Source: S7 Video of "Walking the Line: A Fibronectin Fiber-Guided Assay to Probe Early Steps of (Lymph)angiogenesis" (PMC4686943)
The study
The authors grow human endothelial cells to confluence on gelatin-covered dextran microbeads, place the beads on single fibronectin fibres pulled by hand from a droplet and laid on a transparent silicone sheet, and film how cells behave on the fibres, with or without the growth factors VEGF-A and VEGF-C.

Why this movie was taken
It is one of the example recordings used for describing and tracking cell movement along fibres. The cells are human dermal microvascular lymphatic endothelial cells (LEC). Phase contrast, 10x objective, single panel; cells and fibre are unlabelled, so there are no colours or reporters. The bead is the large round object at the left and the fibre is the horizontal line. Beads and fibres were incubated together for about 6 h before imaging. One frame every 10 min; the printed clock (hours:minutes) runs from 00:00 to 15:40. Scale bar 50 µm. Whether VEGF was added in this recording is not stated.

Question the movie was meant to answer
What do cells from the bead do on the fibre over time, and how does their direction of movement behave?

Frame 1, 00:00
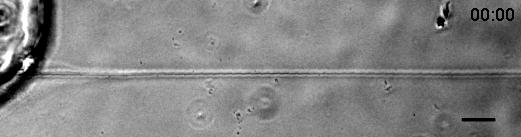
Lymphatic endothelial cells coat the gelatin-covered bead as a confluent monolayer, and the fibronectin fibre touching the bead gives them a way out, a simplified version of a sprout leaving a parent vessel. On the bead, cell-cell junctions and adhesion to gelatin should hold the cells in place. To leave, a cell must extend a protrusion, bind fibronectin through integrins (typically α5β1 and αv integrins in endothelium), pull itself forward by actomyosin contraction, and loosen or keep its attachment to the cells behind. Because the fibre is narrower than a spread cell, it should restrict migration to essentially two choices, away from the bead or back toward it. The assay therefore asks when cells leave, whether they stay connected, and how long they keep a direction.

At the start, after about 6 h of contact, no cell body is visible on the open fibre, but cells may already have begun to leave. A faint grainy patch lies against the bead's edge below the fibre, as a thin, spread cell margin would. The fibre's contrast also changes roughly 100 µm beyond the bead, and a faint oblique edge above the fibre tapers onto it; both could mark a thin lamella probing the fibronectin. The bead's strong phase edge could mimic part of this, so one frame cannot settle it. Individual cells cannot be resolved on the thick, refractile bead, so preparation to leave there is hidden.

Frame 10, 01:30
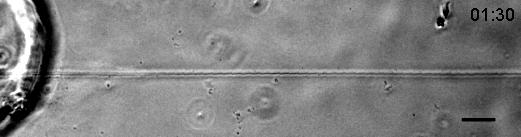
A lymphatic endothelial cell is probably already spread beyond the bead, beside the fibre. At 00:30 the bead draws back about 20 µm and uncovers, just below the fibre, a small ring in a clear zone bordered by grainy material, as expected of a nucleus with perinuclear organelles in a flattened cell. The grainy patch does not follow the retreating bead, so the cell must be held by the silicone, the fibronectin or both. The patch then moves outward by about 55 µm by 01:30, close to 1 µm/min, which is a plausible crawling pace for actomyosin-driven migration.

The cell's front may already lie on the fibre. The change in fibre contrast starts about 100 µm beyond the bead and advances roughly 50 µm, as a very thin lamella creeping over fibronectin would look.

The bead returns after 00:30, ends about 20 µm farther out than it began, and covers the ring again. The bright clump on its surface first swings away from the fibre and then well past it along the rim, so the bead turns as well as slides. Cells pulling on the fibre or silicone could do this, but settling, rocking or medium flow is equally possible, and the fibre does not bend to reveal a pull.

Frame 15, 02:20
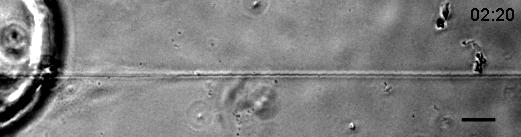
The lymphatic endothelial cell beside the fibre keeps moving away from the bead. Its ringed centre, probably the nucleus, comes clear of the bead's edge at 01:40 and travels roughly 20 µm outward by 02:20, with grainy cytoplasm around it. Ahead of it, oblique streaks sharpen from 02:00, and the change in fibre contrast moves about 45–50 µm farther along the fibre. Together these fit a flat cell whose thin lamella is guided by adhesion to fibronectin while the body follows alongside. The low contrast leaves open how much of the cell grips fibre and how much silicone.

The bead turns back the other way: its surface clump returns to the fibre, while the rim shifts outward by roughly 10 µm. A reversal is hard to explain by settling alone and is compatible with cells pulling through actomyosin, although medium flow could still contribute.

A small dark particle ahead of the nucleus moves about 15 µm toward the bead while neighbouring specks hold still. It could be carried by rearward actin flow on the lamella's upper surface, but it is only one particle and loose debris is drifting nearby.

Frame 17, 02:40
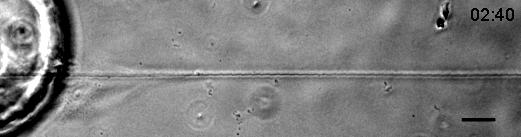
The lymphatic endothelial cell now spans the corner between bead and fibre as a thin, stretched sheet. Its ringed nuclear region moves another 10–15 µm outward. Ahead of it, faint oblique streaks run from the bead's lower flank and converge on the fibre roughly 100 µm out. Such a taper would be expected if lamella extension, which on fibronectin depends on Rac1 in other endothelial cells (PMC7264094), were guided by adhesion to the fibre and then put under actomyosin tension. The change in fibre contrast farther out advances only about 10 µm, so the front probably creeps rather than surges.

The bead slides about 15 µm outward along the fibre, mostly in the last ten minutes, as if hauled by cells anchored ahead of it. The small dark particle that had moved beadward now stays put, so it gives no further sign of rearward flow. Loose debris also drifts off the fibre, showing that the medium moves, so flow remains a possible contributor to the bead's slide.

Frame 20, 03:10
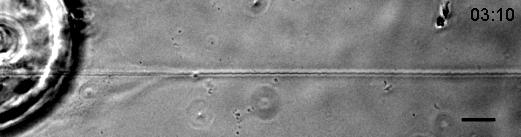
The lymphatic endothelial cell beside the fibre keeps advancing while the bead behind it turns. Its ringed nuclear region moves roughly 15–20 µm outward while nearby specks hold still, and the tapered sheet below the fibre persists ahead of it. The change in fibre contrast is now close to a small particle about 170 µm out, with the fibre appearing finer toward the bead. A very thin cell edge has probably reached about there, although the particle itself makes the position uncertain.

The surface clump on the bead travels steadily some 70 µm along the rim, away from the cell, and structures on the bead face move the same way, much farther than the outline shifts. The bead is therefore turning as well as creeping about 10 µm outward. Sustained turning fits actomyosin pulling through an off-centre attachment, but the repeated reversals and the debris drifting through still allow flow or a rocking bead.

The nuclear region outpaces the bead only slightly here, so this interval alone cannot tell whether the cell crawls by itself or is partly carried.

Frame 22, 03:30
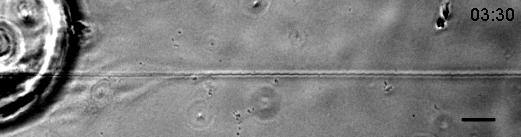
The lymphatic endothelial cell now clearly moves by itself rather than being carried by the bead. Its ringed nuclear region and the grainy patch beside it both travel about 20 µm outward, while the bead's edge withdraws slightly. Joint movement of nucleus and perinuclear material fits a body drawn forward behind a thin front that is already attached.

The front probably advances too. The change in fibre contrast moves from near the small particle about 170 µm out to roughly 15 µm beyond it. The oblique streaks below the fibre sharpen, and fainter ones now appear above it, also tapering toward the fibre. Cell material may thus be converging from both sides, as expected if fibronectin adhesion concentrates traction there.

The surface clump swings back roughly 10–15 µm toward the fibre, ending the bead's sustained turn; uneven pulling or a rocking bead could explain it.

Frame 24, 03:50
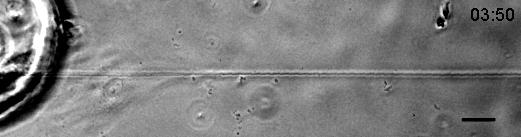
The lymphatic endothelial cell and the bead now move in opposite directions: the cell creeps outward while the bead retreats. The bead's edge withdraws by roughly 15–20 µm along the fibre, taking its surface clump with it, yet the ringed nuclear region below the fibre moves about as far outward, mostly in the last ten minutes. This opposite movement confirms that the cell is anchored to the substrate and pulls itself along. Actin-driven spreading on integrin-bound fibronectin or silicone can continue while any remaining hold on gelatin loosens.

The bead's retreat does not fit a steady inward-to-outward pull by the anchored cell. Slackening tension, pulling by hidden cells elsewhere, or medium flow could all cause it.

Oblique streaks above the fibre are clearer, supporting cell contact on both sides, though the retreating bead also uncovers some of this region. The change in fibre contrast hardly moves, so the body is probably catching up with a front that has paused. The nucleus stays beside the fibre rather than on it.

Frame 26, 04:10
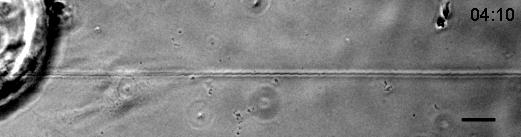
The lymphatic endothelial cell carries its thick, nucleus-bearing body away from the bead, through the corner beside the fibre. The ringed nucleus and the grainy patch around it advance steadily, about 10 µm per ten minutes, while neighbouring specks hold still. The oblique patch below them moves along and darkens, as expected if a cell body is being drawn forward by actomyosin contraction behind an already attached lamella.

The bead's edge withdraws another 15–20 µm and its surface clump swings about 25 µm away from the fibre, mostly in the last ten minutes. This widens the gap and leaves little doubt that the cell no longer moves with the bead. Recoil after partial release is possible, but debris also leaves the fibre, so flow may contribute.

The change in fibre contrast barely moves, so any thin front there appears held while the nucleus closes on it. The outer fibre remains unoccupied.

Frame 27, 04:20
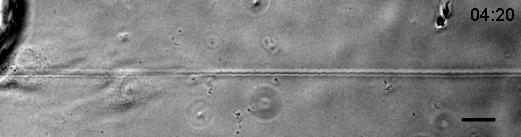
A second lymphatic endothelial cell proves to have transferred from the bead to the substrate, because it stays behind when the bead pulls away. The bead's edge withdraws roughly 60–70 µm in ten minutes, much faster than before, and uncovers a grainy, flattened patch just above the fibre, with a dark margin below it. A smoother centre ringed by granules suggests a spread cell with its nucleus and perinuclear organelles. It was probably hidden beneath the bead rather than newly arrived, so the time it left the bead cannot be read from the movie.

The first cell, below the fibre, does not follow the bead; its ringed nucleus edges a few micrometres farther outward. Both cells are therefore anchored to silicone or fibronectin independently of the bead. The bead's jump could follow rupture of remaining cell-bead adhesions, a pull from hidden cells, or flow, since loose debris also shifts. The fibre stays straight, and its outer stretch remains empty.

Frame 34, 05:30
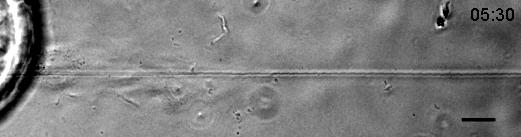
The lymphatic endothelial cells now migrate outward as at least two bodies flanking the fibre, probably gripping fibronectin or silicone through integrins. The ringed nucleus below the fibre advances about 70 µm in 70 minutes, steadily near 1 µm/min, with its grainy surround travelling along while nearby specks stay put. The change in fibre contrast ahead of it moves about 80 µm outward over the same time, so this leader's thin lamella probably keeps its lead of 120–140 µm along the fibronectin. The granular cell above the fibre also advances, by roughly 45 µm judged from its dark granules, and was already doing so while the bead retreated until about 04:40, so it was not simply being pushed.

The bead then returns with increasing speed, ending well beyond its 04:20 position and partly covering the trailing cell's rear. Cells still attached may be towing it, but new floating fragments show that flow could help. Neither cell body has wrapped the fibre, so the fibre seems to guide them from alongside.

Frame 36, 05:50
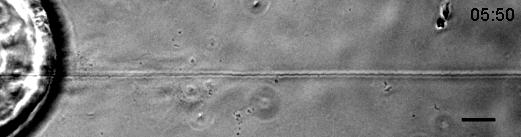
The leading lymphatic endothelial cell keeps migrating outward beside the fibre. Its ringed structure advances about 20 µm in 20 minutes, in two nearly equal steps parallel to the fibre, with its grainy surround following. The ring and granules are now more distinct, strengthening their reading as a nucleus with perinuclear organelles. Faint oblique streaks ahead of this body slope toward the fibre, probably a thin lamella whose integrin adhesions give actomyosin something to pull against.

The granular cell above the fibre also moves outward, but by only about 10–15 µm, so the two are not advancing in lockstep.

The bead moves roughly 40 µm outward at the fibre, faster in the second ten minutes, and covers more of the trailing cell. The leader does not speed up with it, which argues against the bead pushing this cell. Contracting cells still attached could haul the bead faster than they crawl, but fragments washing away leave flow possible. Neither cell body has wrapped the fibre.

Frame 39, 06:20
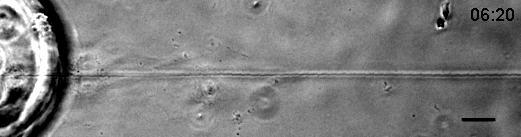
The leading lymphatic endothelial cell keeps its direction and pace. Its grainy nuclear region moves about 25–30 µm outward in 30 minutes, still near 1 µm/min and parallel to the fibre. Far ahead of it, a faint wedge now tapers onto the fibre just beyond the small particle where the contrast transition used to sit. That is probably a thin leading lamella gripping fibronectin and drawing the body along, though no outline links the two.

The trailing cell comes out from the bead's edge. An oval, granule-ringed centre, probably its nucleus, becomes visible above the fibre, and granules now lie close against the fibre. The bead advances only about 5 µm, mostly in the first ten minutes, so the cell is not simply being pushed.

Ahead of the trailing cell, oblique edges sharpen and fan away from the fibre. A bright particle there drifts roughly 10 µm toward the bead while a neighbouring speck stays still, possibly carried by rearward actin flow over a lamella. Neither cell body visibly wraps the fibre.

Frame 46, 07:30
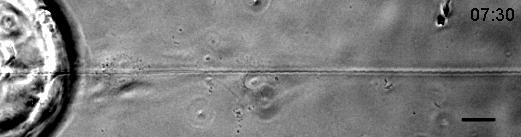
The leading lymphatic endothelial cell is now closing in on the fibre as it migrates outward. Its ringed nuclear region travels about 65 µm in 70 minutes, still near 1 µm/min, while its distance from the fibre roughly halves, mostly after 07:00. By 07:30 it lies almost against the fibre, with faint granules opposite it, so its cytoplasm may now straddle the fibronectin. A faint oblique edge ahead tapers onto the fibre farther out than before, as expected if integrin adhesions there draw the body inward and forward.

The trailing body advances about 45–50 µm, well beyond the bead's 10–15 µm, and its granules now lie across the fibre. From about 06:50 a second oval centre, resembling a nucleus, is visible below the fibre opposite the granular one above, and from 07:00 a dark ridge borders it and persists. The follower may therefore be two cells abreast, one on each side of the fibronectin, or a single cell with two nuclei.

The bright particle above the fibre now lies farther outward, so my rearward-flow reading was weak. Changing strands on the bead near the fibre hint that more cells are rearranging there.

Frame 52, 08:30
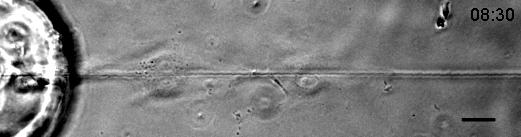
The leading lymphatic endothelial cell speeds up along the fibre without turning back. Its ringed nuclear region covers about 80 µm in an hour, near 1 µm/min until 08:00 and then nearly twice that. The fibre's contrast transition also lies much farther out by 08:30, probably marking a thin lamella reaching ahead along the fibronectin.

The bright particle between the cells travels about 70 µm outward and settles against the fibre, keeping near the leader's pace. It probably rides on the leader's tail, or on a lamella from the follower, as cytoplasm is gathered onto the fibre.

The trailing body also speeds up, covering about 15 µm by 07:50 and another 50 µm by 08:30, while the bead stays almost still. A bright rod between bead and cell around 08:00, gone by 08:20, could be a releasing rear attachment or passing debris. Oval, nucleus-like centres travel abreast above and below the fibre, with the dark ridge beside the lower one, so the follower is either a pair of cells or one straddling cell with two nuclei. I will call it the trailing cell. Its gap to the leader widens only slightly, and no junction is resolved.

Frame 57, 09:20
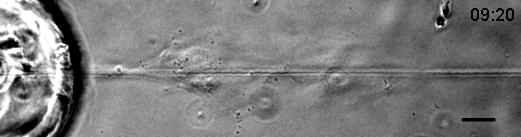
A thick strand of lymphatic endothelial cytoplasm probably emerges along the fibre behind the trailing cell, then thins or withdraws. It appears at the bead's edge by 08:40 and lengthens to roughly 80 µm by 09:00, meeting that cell's fan-shaped rear from 08:50. By 09:10 most of its thickness is gone, leaving a thinner band that still runs from the bead toward that cell, with a rounded knob on it that shifts about 20 µm beadward by 09:20. This could be another cell's protrusion collapsing, or a tether to the bead stretched by the migrating cell and then partly giving way; the short-lived rod around 08:00 shows no clear link. A rounded, recoiling knob fits lost adhesion with actomyosin contraction.

The trailing cell advances about 45–50 µm without a jump after the strand thins, so the strand was not its main brake. The leader covers about 40 µm but slows to roughly 0.5 µm/min as its nucleus moves up against the fibre; it may now be straddling the fibronectin rather than flanking it.

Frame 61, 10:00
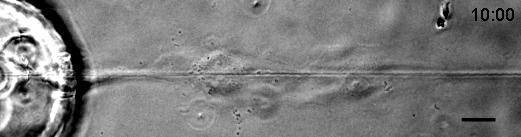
Lymphatic endothelial cytoplasm thickens again where the bead meets the fibre, so the earlier thinning was not a lasting retreat. By 09:30 the rounded knob is gone and a smooth taper reaches toward the trailing cell's rear. It thickens through 09:40, and by 09:50 a concave edge below the fibre joins the bead. Such an inward-curved edge is typical of cytoplasm under actomyosin tension between anchors, so this is probably another cell starting to leave by gripping fibronectin, although a stretched connection to the trailing cell remains possible. The bead shifts outward by only about 5 µm at most while its surface features reshape, which fits cell rearrangement there more than strong hauling.

The leader advances about 30 µm, recovering to nearly 0.8 µm/min. Its nucleus slips farther below the fibre, yet oblique edges above the fibre suggest its cytoplasm still straddles it. The trailing cell follows by roughly 25–35 µm; neither cell reverses.

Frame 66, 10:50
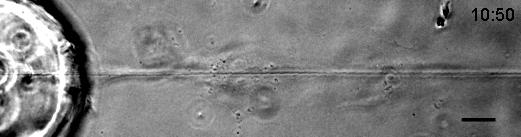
A lymphatic endothelial cell probably strains against the bead, then its attachment flattens or partly lets go. The concave cytoplasm at the bead thickens until 10:20, when a second, shorter taper flanks the fibre from above. Edges drawn in on both sides fit actomyosin tension between bead and fibronectin. By 10:40 the thick base is gone, but a thin taper still reaches toward the trailing cell, so contact with the fibre is not wholly lost. The bead's surface ridge near the fibre disappears by 10:20, and the bead turns slightly and creeps about 5 µm outward, covering some of the base; cell rearrangement or pulling could cause both.

The leader covers about 45–50 µm, near 1 µm/min, while its nucleus draws back toward the fibre, so its slip away was temporary. The trailing cell advances only 20–25 µm, widening the gap; neither reverses.

A grainy, cell-sized patch appears above the fibre only at 10:50. Such abruptness favours a drifting, out-of-focus cell or debris over a crawling one.

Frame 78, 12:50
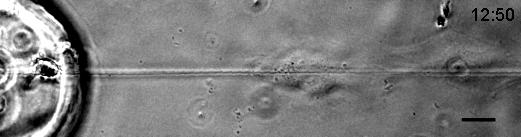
The leading lymphatic endothelial cells keep migrating outward in the same direction, while another at the bead probably fails again to leave. The leader covers about 100 µm in two hours. Its nucleus crosses the fibre around 12:10, then slows markedly above it, so this cell must straddle the fibronectin. Curved edges around it from 11:50 are probably lamella margins under actomyosin tension. Granules it passed stay behind, so some I took for its organelles were probably debris on the substrate.

The trailing cell also covers roughly 100 µm, about twice its recent pace, so the gap stops widening; neither reverses.

At the bead, the inward-curved base thickens again by 11:20 and stays thick for an hour, then vanishes between 12:20 and 12:30, just as a ragged, strongly refractile clump appears on the bead beside the fibre and persists. The cell may have lost adhesion and rounded up; death or settling debris could look alike. The fibre between the bead and the trailing cell's rear now has about the contrast of bare fibre, so the cytoplasm that covered it has probably cleared.

The grainy patch of 10:50 is soon gone, supporting drift.

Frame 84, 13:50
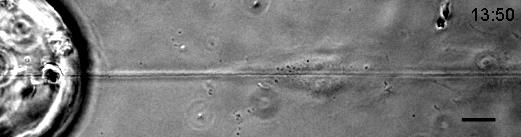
The leading lymphatic endothelial cell stalls, then resumes in its original direction. Its nucleus hardly moves until 13:10, then picks up to about 1 µm/min, covering roughly 40 µm in the hour while drifting some 10 µm farther above the fibre. A curved edge behind it, crossing the fibre at 13:30, has faded by 13:50; this is probably its rear detaching, which would let the body move on, though the edge comes and goes.

The trailing cell is probably being drawn into a spindle along the fibronectin. Its two dark flank patches merge into one lens-shaped outline, its rear becomes a long taper, and a particle at its front travels about 35 µm. Traction at both ends, transmitted by actomyosin, would stretch it this way. An oval centre persists below the fibre under the granular mass above, so two joined cells remain possible. Some granules lag, so they may lie on the substrate.

No new cell leaves the bead. The refractile clump becomes compact and rounded beside the fibre, favouring a detached or dying cell over one spreading, although aggregated debris remains possible. The fibre behind the trailing cell keeps the contrast of bare fibre, so no cell body occupies it.

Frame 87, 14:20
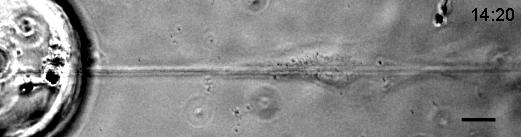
Both lymphatic endothelial cells keep going outward without reversing, and the trailing cell probably comes under more tension. The leader's nuclear region covers about 20 µm in 30 minutes, near 0.6 µm/min, so it slows somewhat from its pace before 13:50, and it stays about the same distance above the fibre. The trailing cell's front particle moves by a similar amount, keeping the gap roughly steady. Granules gather above the fibre around that cell's middle as its lower flank becomes a sharp, pointed margin by 14:20. Curved-in edges on either side of the point fit actomyosin pulling between a lateral adhesion, probably on the silicone, and the fibronectin.

From 14:10, another smooth arc spans the space between the cells and meets the fibre. It may be the leader's rear or the follower's front lamella; no junction is resolved.

At the bead, a second dark, refractile body becomes distinct beside the rounded clump. Additional cells may be rounding up there, although slight bead rotation could also expose debris. No third cell body leaves.

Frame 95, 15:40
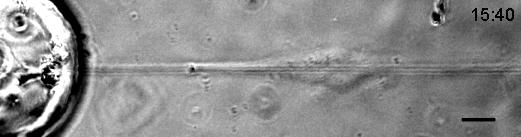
The trailing lymphatic endothelial cell is probably releasing its rear while its body keeps going outward. A step in thickness on the fibre, faint at 15:00, gains a dark tip by 15:30 that lies roughly 45 µm farther from the bead, then pauses. From 15:20 thick material runs from near this tip to the cell body, with a thinner-looking fibre behind it. Loss of integrin adhesion followed by actomyosin recoil of a tail would fit. An hour and a half earlier, however, most of this stretch looked like bare fibre, so such a tail must have been too thin to see; debris sliding along the fibre is an alternative.

The sharp flank extends to 14:30, gives way by 14:50, and a broader dark margin replaces it. The front particle gains about 30 µm relative to substrate debris, near 0.4 µm/min, so the cell slows. The leader's nucleus creeps to the edge of view and passes out of it around 15:10–15:20; neither cell reverses.

On the bead, the refractile clump fragments and reshapes, favouring dying or rounding cells, and no further body leaves. Persistent outward crawling by the leader and the trailing cell or pair therefore remains this recording's clearest result.

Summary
Lymphatic endothelial cells in a monolayer on gelatin can leave by gripping fibronectin, presumably through integrins, and hauling themselves along it by actomyosin contraction. Departure had probably begun before filming: at 00:00 a change in fibre contrast, probably a thin lamella, lay about 100 µm beyond the bead, and at 00:30 the retreating bead uncovered a ringed nucleus beside the fibre. That cell became the leader. Its front advanced about 280 µm by 06:20, some 130–150 µm ahead of its nucleus. At 04:20 the bead jerked back 60–70 µm and exposed a second cell already on the substrate. The leader's nucleus moved near 1 µm/min from 05:50 to 10:00, first beside the fibre and then partly over it, crossed it around 12:10, stalled until 13:10 and left view around 15:10–15:20. The trailing body moved about 0.9 µm/min until 10:00 and 0.6 afterwards, and became spindle-like by 13:50. It carried two nucleus-like centres, one on each side of the fibre, so it may be two cells. Strands at the bead rose and collapsed between 08:40 and 12:30 without releasing another body.

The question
The movie answers this well for the cells shown. A leader and a trailing cell or pair left the bead and migrated outward; they slowed or stalled at times, but none reversed visibly. Frames 03:30, 05:50 and 10:00 show the leader's ringed nucleus progressively farther from the bead, and frames 10:00 and 15:40 show the trailing body's continued advance. Direction was therefore persistent for about 15 hours. The fibre does not enforce this: in a companion recording from the same study, a lone lymphatic endothelial cell turns round and comes back to its bead. In fibroblasts, persistence on fibronectin needs α5β1 and αvβ3 integrins, but engaging them is not sufficient (PMC4796868). Neighbours, avoidance of the crowded bead or a growth-factor cue could contribute here, and VEGF status is unknown. Exact departure times are hidden, and cells from one bead cannot establish typical behaviour.

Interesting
First, the cells flanked and straddled the fibre, with lateral margins that were probably anchored on silicone. The fibre may act as a preferred adhesive track rather than strict confinement. I am fairly confident of the leader's straddling, less of the silicone adhesion. Paxillin imaging, silicone passivated against adhesion and suspended fibres would test it.

Second, cytoplasm at the bead repeatedly extended, thickened and vanished, including a rounded knob recoiling at 09:10–09:20. This could be another cell failing to leave, or the trailing cell's tether giving way. Confidence is low to moderate. Mosaic membrane labelling would assign ownership, and myosin inhibition or laser cutting would test tension.

Third, the follower kept the leader's direction while the spacing between nuclei widened from roughly 150 µm at 04:50 to 200 µm by 07:30 and about 250 µm by 14:20, without a resolved junction. They may be linked by thin processes, follow matrix altered by the leader, or move independently. Confidence in coupling is low. Nuclear and VE-cadherin labelling would count the cells and show contacts; leader ablation and comparison with solitary cells would test coupling.

